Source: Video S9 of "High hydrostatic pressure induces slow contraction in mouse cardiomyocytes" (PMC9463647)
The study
The authors isolate ventricular cardiomyocytes from adult male C57BL/6J mice, place them in the chamber of a high-pressure microscope, and examine how hydrostatic pressure (up to 20 MPa) affects cell shape, sarcomere length and intracellular calcium.

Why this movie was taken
It belongs to the calcium imaging part, which compares ambient pressure (0.1 MPa) with 20 MPa. From the file order this is the 0.1 MPa recording; no pressure label is seen in the frames supplied. Cells are loaded with the calcium dye Cal-520 AM (shown in grayscale, brighter when calcium rises) and kept in normal Tyrode solution at room temperature. Single panel, wide-field fluorescence through a 40x objective, 10 frames per second, about 30 s; the printed clock runs from 00:00 to 00:29 (min:s). The video caption gives the scale bar as 20 µm (the related figure's bars are 10 µm).

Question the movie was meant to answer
How do the calcium signal and the shape of the cell behave over about 30 s at ambient pressure, as a reference for the pressurised cells?

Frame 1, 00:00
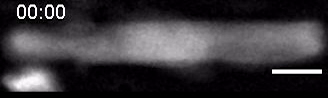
An adult mouse ventricular cardiomyocyte lies here alone, freed from its neighbours, a rod packed with sarcomeres and mitochondria. In a normal beat, depolarisation opens L-type calcium channels in the T-tubules, and the entering calcium opens ryanodine receptors on the sarcoplasmic reticulum. The released calcium binds troponin C and lets myosin pull on actin; SERCA and the sodium-calcium exchanger then clear it and the cell relaxes. No pacing is mentioned, so this recording asks what the cell does when left alone at ambient pressure: whether calcium stays low, or the reticulum releases it spontaneously as local sparks or travelling waves, and whether length follows.

The cell keeps an extended rod shape, about 125 µm long by the 20 µm bar, which argues against hypercontracture. Cal-520 signal is moderate but uneven, strongest in a broad zone across the middle. That zone may be a calcium release under way, or simply thicker cytoplasm or nuclei holding more dye, since wide-field light sums through the cell's depth; one frame cannot decide, but a wave would move or fade within seconds. The much brighter body beside one end is probably a damaged, calcium-overloaded cell or debris, though heavier dye loading would look the same.

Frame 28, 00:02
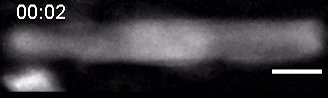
The cardiomyocyte stays quiescent over these two seconds: no calcium transient or wave appears, and its length holds at about 125 µm, so there is no sign of a twitch. The brighter middle zone keeps its extent, which weakens the idea of a release in progress. In other work, cardiac calcium waves travel at roughly 50–100 µm/s (PMC13754233), so one would have moved far along this cell by now. Thicker cytoplasm or uneven dye, perhaps around the nuclei, is the likelier explanation. In the last tenth of a second the whole cell begins to slide sideways, away from the bright neighbour, by about half a micrometre without shortening, so something outside the cell probably moves it.

Underneath, the sarcolemma is probably holding its resting potential, with L-type channels closed, while SERCA and the sodium-calcium exchanger balance the small resting leak from the reticulum. Individual sparks cannot be excluded, because they last only tens of milliseconds and wide-field blur would dilute them. The cell and the bright body beside it both dim by about 3–4%, which fits dye bleaching; the bright body does not cycle, consistent with sustained overload or trapped dye.

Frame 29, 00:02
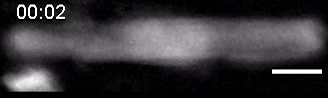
The cardiomyocyte is still chemically at rest, but it is being moved. Within this same clock second its Cal-520 signal neither rises nor spreads and the bright middle zone holds its level, yet the whole cell slides sideways by another 0.4–0.5 µm in a tenth of a second, away from the bright neighbour, which stays fixed. Its length does not change. The faint mottling in the middle zone rearranges without any spot growing or travelling, so it is better read as noise than as sparks joining into a wave.

Movement of one cell past a stationary neighbour, without shortening or a calcium rise, points to an outside pull or push on a loosely attached cell rather than a stage or camera shift. Calcium release probably stays below the threshold for regeneration: ryanodine receptors open only sporadically, and SERCA and the sodium-calcium exchanger remove what leaks. With troponin C then mostly unoccupied, few cross-bridges would form, which agrees with the unchanged length.

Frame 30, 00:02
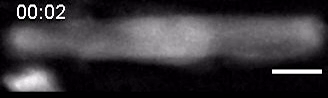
The cardiomyocyte remains quiescent while its sideways displacement speeds up, with no regenerative calcium release and no shortening. In one tenth of a second the narrow end moves about 0.6 µm and the far half about 1 µm, so the rod is swinging about its narrow end as well as sliding. Cal-520 does not rise anywhere along it, and the border of the bright middle zone does not advance into the dimmer cytoplasm on either side. The brightest specks in that zone differ between frames without leaving a spreading focus, so they still look like noise rather than release sites recruiting one another.

The end-to-end length is essentially unchanged and no calcium rise accompanies the shift. Cross-bridge contraction should draw the ends together, so passive movement is likelier: fluid flow, or a neighbour out of view tugging on this cell, could do it. The reticulum is probably still holding its calcium and the myofilaments are largely inactive, though the interval is too short to exclude infrequent spontaneous waves.

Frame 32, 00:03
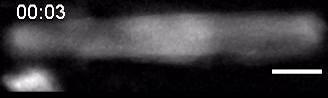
The cardiomyocyte reaches the end of its sideways swing as the clock passes to 00:03, still without any sign of its own activity. Its narrow end has by now been carried about 1.8 µm and its far half about 3.3 µm away from the bright neighbour, which has not moved; roughly a third of that came in this interval, and the movement then stops. The distance between the two ends stays within about a micrometre. Cal-520 does not rise anywhere along the cell, and the bright middle zone keeps its borders and dims slightly, probably because the swing tilts it a little out of focus.

A displacement of this size, fast but without a calcium rise or shortening, is better explained by an outside force on a loosely attached rod than by cross-bridge force; a contracting neighbour out of view or a pulse of fluid is possible. The reticulum is probably still taking up calcium about as fast as it leaks, although whole-cell fluorescence cannot show how full that store is or how close it lies to spontaneous release.

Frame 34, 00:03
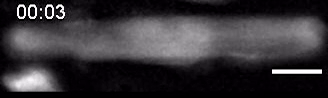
The cardiomyocyte is swinging back toward its starting place: the far half returns by about 1.6 µm and the narrow end by about 0.6 µm in 0.2 s, roughly half of the earlier displacement at the far end. No Cal-520 rise starts or spreads, and its ends stay about as far apart as before. The middle zone looks about 6% dimmer and softer, without a wave leaving it. That is more likely tilt or focus than SERCA finishing off a release, since no transient came first.

The far half moves more than the narrow end, so the cell pivots while the bright neighbour stays still; the whole field is not shifting. A thin streak along its flank also becomes clearer, probably a membrane edge or fold turned into focus. A faint object now shows at the field's edge, beside the middle of the cell, on the side toward which the cell had been carried. It may be another cell or drifting debris. If it is a contracting myocyte, it could have pulled this cell toward it and then let go, but fluid motion could account for both. Neither suggests cross-bridge activation in the central cell.

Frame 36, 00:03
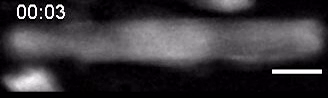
The central cardiomyocyte still shows no calcium transient, but something beside it is changing quickly. The object at the field's edge, faint before, reaches about 3 µm closer to the cell's flank within 0.2 s, mostly in the first half of that time, and becomes much brighter. Drifting debris now looks less secure: a neighbouring myocyte bending or thickening during a spontaneous calcium release could also do this. Most of the object is out of view, though, so bringing a brighter part into the field would look the same as a true Cal-520 rise.

The central cell goes on returning toward its starting place, its middle and far half by about another micrometre, with no shortening. Since it was first carried toward this object's side, and was already swinging back before the object came into view, the object's edge did not simply push it away on arrival. A neighbour that pulled and then released it, or fluid moving one way and back, fits the order better. The cell's own cross-bridges need not have been activated, and the disturbance has not visibly triggered regenerative release here.

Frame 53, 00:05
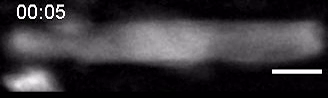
The object at the field's edge behaves more like a living neighbour than debris: its brightness collapses within about 0.3 s and does not come back over the next second or so. It mostly fades where it is rather than pulling back, while its brightest part slides several micrometres along the flank toward the central cell's blunt end. That would fit a neighbouring myocyte whose calcium wave passes and is then taken up by SERCA, although an object leaving the focal plane remains possible. The central cell settles by a further half micrometre or so and ends close to its starting position at resting Cal-520, without shortening, which supports passive displacement rather than a contraction of its own.

By 00:05 a new patch, roughly 10 µm across, brightens beside the narrow half on the flank away from the bright neighbour, within a dim haze already present there. It appears within about a tenth of a second, so it may be a focal release in an out-of-focus part of this cell or in an overlapping one; drifting material is the alternative. Spread along the cell would favour a calcium wave.

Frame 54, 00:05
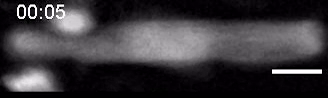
The patch beside the narrow half now brightens strongly within the same clock second, becoming a compact oval about 13 by 9 µm. The cardiomyocyte's own cytoplasm next to it does not follow: a dimmer band separates the two, and no Cal-520 front runs toward the middle or either end. A large release inside this cell should raise calcium in the adjoining sarcomeres by diffusion and recruit nearby ryanodine receptors, so my earlier suggestion of an out-of-focus part of this cell now looks less likely.

The oval probably belongs to a separate, partly overlapping myocyte or cell fragment. Its brightening over an existing haze would fit spontaneous reticulum release there, but its centre also shifts a few micrometres and its outline sharpens, so dye-rich material moving into view or focus remains possible. The main cell neither moves nor changes length in this tenth of a second, so its myofilaments probably remain largely inactive.

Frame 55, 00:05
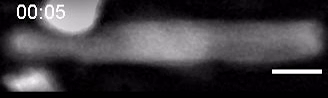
A neighbouring cardiomyocyte is probably having a spontaneous calcium wave. The compact oval beside the narrow half spreads into a broad, rounded cell end about 22 µm across, well beyond the dim haze seen before. Its border facing the central cell hardly moves, while the Cal-520 signal runs 3–4 µm to each side along that border and farther away from the central cell, all in a tenth of a second. Growth outward from one bright focus at that pace is what a calcium wave would do, so I now think drifting dye-rich material is less likely, though a focus change is not excluded. Ryanodine receptors near that cell's tip probably opened first, and the released calcium recruited the next release sites by calcium-induced calcium release. The neighbour's length cannot be followed, since most of it lies out of view.

The central cardiomyocyte does not join in: its narrow half stays dim right beside the bright end, and its length is essentially unchanged. This fits dissociated myocytes lacking working gap junctions, with each cell's reticulum reaching release threshold independently.

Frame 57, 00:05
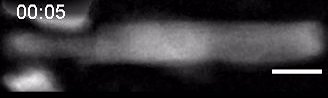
The neighbouring myocyte's calcium wave is probably moving on along the cell while the calcium behind it is cleared, with SERCA pumping it back into the reticulum and the sodium-calcium exchanger exporting some. Over 0.2 s the lit edge advances about 14 µm toward the central cell's narrow tip, or roughly 70 µm/s, within the 50–100 µm/s reported for ventricular waves (PMC13754233). Where the release began, Cal-520 now falls, and it falls first in the part farther from the central cell, leaving a narrowing, fading band. The order of brightening, from the compact oval outward, still favours a start in this cell end.

The same end draws back by about 2 µm and shifts several micrometres sideways, probably because calcium on troponin C has activated cross-bridges, though passive movement could contribute. The central cardiomyocyte is displaced a few tenths of a micrometre away from it, as if lightly pushed, but shows no wave and keeps its length. Its narrow half dims by about a quarter, to below its level before the flash, so lost spilled light cannot explain it; slight tilt or an image-processing effect is likelier than a fall in calcium.

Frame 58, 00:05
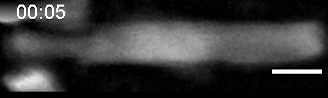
The neighbouring myocyte's wave is leaving the part of the cell where it started. The bright band nearest the central cell's narrow half has faded to a dim haze somewhat brighter than the one seen before the release, as expected if SERCA and the sodium-calcium exchanger have cleared most of the calcium. Meanwhile the part farther along, beside the central cell's narrow tip, brightens, continuing the advance seen over the previous 0.2 s. One wave sweeping along the neighbour's flank, with decline following rise, explains both halves. A second overlapping cell firing separately, or a contraction pulling a still-bright part across, remains possible.

The central cardiomyocyte is nudged a little farther from its active neighbour, by a tenth or two of a micrometre, and its narrow end does not draw in by more than about half a micrometre, with no Cal-520 rise. Its narrow half stays dimmed. Passive displacement by the neighbour is likelier than its own cross-bridge force, and its reticulum still shows no regenerative release.

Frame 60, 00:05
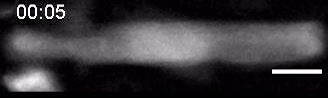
The neighbouring myocyte's calcium event is ending in the part we can see. The bright region near the central cell's narrow tip dims while its border pulls back about 1 µm, then nearly vanishes, all within about 0.2 s. The haze beside the narrow half fades over the same interval, as the trailing side of one passing wave would. SERCA and the sodium-calcium exchanger are probably clearing calcium, but the border also retreats, so a still-active cell could be pulling its end out of view or focus. Relaxation cannot be separated from withdrawal here.

The central cardiomyocyte's narrow half regains the brightness it had before the flash, without exceeding it, and its ends stay in place to within about half a micrometre. Recovery to the old level is what a passing tilt or an image-processing dip would leave; a calcium rise would have overshot it. No front travels and the cell does not shorten, so its reticulum still shows no regenerative release.

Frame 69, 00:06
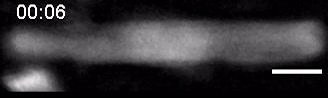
The central cardiomyocyte is back to undisturbed rest: over this roughly 0.9 s no Cal-520 front starts or travels, its ends stay where they were, and its length is unchanged. The whole rod drifts back toward the neighbour's side by a few tenths of a micrometre, as expected if a passively displaced cell settles once its neighbour stops pushing. Its signal slips by several percent, but the separate bright body dims by a similar fraction at the same time, so this is an imaging change rather than the tail of a calcium transient.

The neighbour's last bright trace near the narrow tip disappears early and does not return, leaving only dim haze. Its reticulum is probably refilling through SERCA while its ryanodine receptors recover, though its hidden part could still be active. The central cell's release sites remain below the threshold for a wave, despite the mechanical disturbance.

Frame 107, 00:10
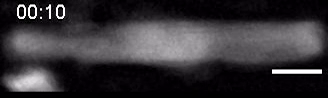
The central cardiomyocyte stays quiescent for about four more seconds: Cal-520 shows no rise, front or transient-like decay, and length holds to within half a micrometre. At the wave speeds cited earlier, calcium release would need more than a second to cross this cell, so a full wave is unlikely to have been missed, though brief sparks could be. SERCA uptake and sodium-calcium exchange are probably still matching the resting leak, with too little calcium on troponin C to recruit many cross-bridges.

Its flanks, blunt end and middle zone also hold their outlines to within about 0.2 µm, so the rod has settled fully after being displaced. The displacement has left no lasting shortening or swelling that would suggest injury.

The neighbour's haze also stays dim, so its earlier release does not repeat here at a short, regular interval. Its reticulum may be refilling, but its hidden part could still be active. The bright body persists without cycling, only dimming slowly, which still fits overload or trapped dye.

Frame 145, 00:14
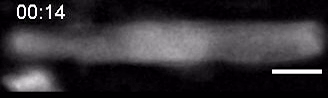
The central cardiomyocyte remains quiescent through this further interval of about four seconds. No Cal-520 front starts or travels, and length and outline hold to within about 0.2 µm. The signal does sink slowly, by about 5% in the middle zone, while the separate bright body loses about 7%. Two cells dimming together without any event points to dye bleaching rather than SERCA lowering calcium in this cell. The middle zone keeps its borders nine seconds after the neighbour's release, which further favours thicker cytoplasm or uneven dye over released calcium.

The lack of any delayed wave suggests that the earlier displacement did not leave this cell's reticulum overloaded or its ryanodine receptors persistently leaky, though small sparks would escape detection. SERCA and the sodium-calcium exchanger probably still balance the leak. The neighbour's haze stays dim too; its release is therefore not frequent here, although a brief event or activity in its hidden part could be missed.

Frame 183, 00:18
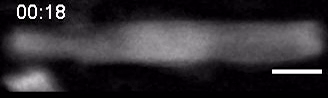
The central cardiomyocyte stays quiescent for about four more seconds: no Cal-520 front starts or travels, and both ends hold their positions. The slow dimming continues, by about 3–4% in this cell and nearly 6% in the bright neighbouring body, well beyond the frame-to-frame flicker. A smooth decline shared by separate cells, steeper in the brighter one, points to dye bleaching rather than SERCA lowering calcium here; because the outlines stay sharp to the same degree, focus drift is a weaker explanation.

About thirteen seconds have now passed since the neighbour's release without a wave here, so spontaneous regenerative release in this cell is at least infrequent at ambient pressure. Its ryanodine receptors probably still open too sporadically to recruit one another, leaving few cross-bridges active. The neighbour's haze beside the narrow half also stays dim, which still fits an isolated release rather than rapid cycling, although its hidden part cannot be judged.

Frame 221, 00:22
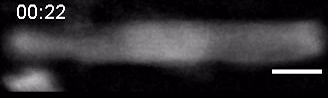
The central cardiomyocyte stays at rest for about four more seconds: no Cal-520 front starts or travels, the bright middle zone keeps its borders, and length holds to within half a micrometre. The signal slips by another 3%, and by about 5% in the separate bright body. This steady, shared loss continues to favour dye bleaching over a real fall in resting calcium, although a single-wavelength dye cannot rule out a small real fall underneath it.

About seventeen seconds after the neighbour's release, that cell's visible end still shows only dim haze, so its wave looks increasingly like an isolated event, with its hidden part unjudged. In the central cell, SERCA and sodium-calcium exchange probably still match the resting leak, leaving troponin C mostly unoccupied. This lengthens the quiet baseline, but it cannot show that the cell would respond to a stimulus, because no beat has been evoked.

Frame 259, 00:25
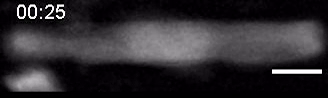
The central cardiomyocyte does not visibly change its activity over these roughly three to four seconds: no Cal-520 front starts or travels, and both ends hold their positions to within half a micrometre. The signal keeps sinking by another 2–5% along the cell and by about 3% in the bright body, the same slow, shared trend as before, so bleaching remains the best reading. Neither a release nor a contraction is indicated.

The neighbour's visible end still shows only dim haze, about twenty seconds after its release. Isolated release in one cell beside sustained quiet in another suggests that reticulum load or ryanodine receptor leakiness differs between myocytes, even in the same bath and probably at the same ambient pressure. For the central cell, the reference remains a calcium signal with no events and a steady length, most likely with uptake and extrusion still matching leak.

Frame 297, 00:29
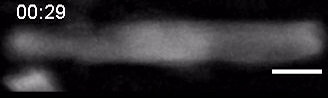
The central cardiomyocyte ends the recording as it began, at rest: over these last four seconds no Cal-520 front starts or travels, and its length holds to within half a micrometre. The signal falls a further 2% or so, and about 5% in the bright body, without shortening or any event, so dye bleaching is likelier than calcium being cleared.

Across about 29 s, this cell therefore gives a reference without calcium events and with an extended, constant length. Its raw signal ends about a fifth lower than it began, while the bright body loses about a third; the loss runs smoothly through both, so resting calcium was probably steady beneath it, although an uncalibrated dye cannot give its level. SERCA and sodium-calcium exchange are probably still offsetting the reticulum's leak, with few cross-bridges engaged. The neighbour's visible end stays dim about 24 seconds after its apparent release, so spontaneous activity can occur at ambient pressure but is not shared by every cell. One quiet cell, never stimulated, cannot show how often such release happens or how strongly it would contract.

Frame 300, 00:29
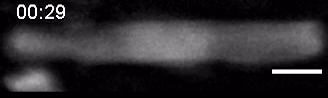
The central cardiomyocyte does not visibly change in these last three tenths of a second: Cal-520 varies only by its usual flicker, no release focus grows or travels, and both ends stay in place. The interval is long enough to show the onset of a twitch or the first 15–30 µm of a wave at the speeds cited earlier, so neither seems to be starting as the recording ends. The neighbour's haze beside the narrow half also stays dim, with no second release in its visible part.

Resting leak and uptake are probably still balanced, with few cross-bridges engaged. The extended, unshortened shape suggests that resting calcium is low, but Cal-520 alone cannot show it, since the dye is single-wavelength and no calibration is given.

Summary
In a ventricular myocyte, L-type calcium current or spontaneous ryanodine receptor opening can trigger sarcoplasmic reticulum release. Calcium on troponin C permits contraction, then SERCA and sodium-calcium exchange clear it. The central cardiomyocyte stayed at rest throughout: Cal-520 showed no transient or wave, and the rod remained about 125 µm long, to within a micrometre. Late in 00:02 it was swept sideways, away from the fixed bright body, by about 1.8 µm at its narrow end and 3.3 µm at its far half within about 0.5 s. It was already swinging back when a bright object, perhaps a neighbouring myocyte, flashed briefly at the field's edge on the side toward which it had moved. At 00:05 an adjoining object, probably another part of a neighbouring myocyte or a second one, brightened from one focus into a cell end about 22 µm across. The signal ran on toward the narrow tip at roughly 70 µm/s while fading behind, as a spontaneous calcium wave with contraction would. The central cell was nudged about half a micrometre away, without a Cal-520 rise. From 00:06 to 00:29 both stayed quiet in view. The central cell's signal fell by about a fifth and the bright body's by about a third, smoothly, which points to dye bleaching.

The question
At presumed ambient pressure, the central cardiomyocyte had no calcium events and kept its extended shape for about 29 s. Frames 00:00, 00:14 and 00:29 show the same bright middle zone and end positions; 00:03 and 00:05 show displacement without a calcium rise. The movie answers clearly for this unstimulated cell, but only partly as a reference: 00:05 suggests that another cell released calcium spontaneously, so quiescence may not be universal. In a companion Cal-520 recording from the same study, by contrast, a cell shortened by about 12% over the same span without a wave; its pressure is not printed. Bleaching must be corrected before resting levels are compared, the dye is uncalibrated, sarcomeres are not resolved, and brief sparks could be missed. The pressure here is inferred from file order.

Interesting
1. The neighbour's flash at 00:05 did not spread to the central cell. Each isolated myocyte may reach release threshold independently, for example through different reticulum load. I am moderately confident: the spread from one focus at wave-like speed supports a wave, and another recording of the study shows waves in one cell beside quiet ones, but a focus change remains possible. Confocal line scans of both cells, followed by caffeine to measure store content, would test this.

2. The central cell was displaced by up to 3 µm near 00:03 and slightly at 00:05 without a visible calcium response. An out-of-view neighbour may have pulled and released it, or fluid moved it; the order of events argues against a simple push by the object. Because its length hardly changed, its sarcomeres were probably not stretched. In other work, about 10% axial stretch raised the spark rate in mouse myocytes (PMC7179564), and such sparks would escape detection here. Confidence is low. Calibrated stretch with carbon fibres during fast calcium imaging, in a wider field, would test it.

3. The middle zone stayed brighter throughout. This probably reflects thickness, nuclei, uneven dye or overlap with another cell, rather than sustained release. I am fairly confident that it is not a wave, but not which cause applies. Confocal z-stacks with a nuclear stain and ratiometric calcium dye would separate these.

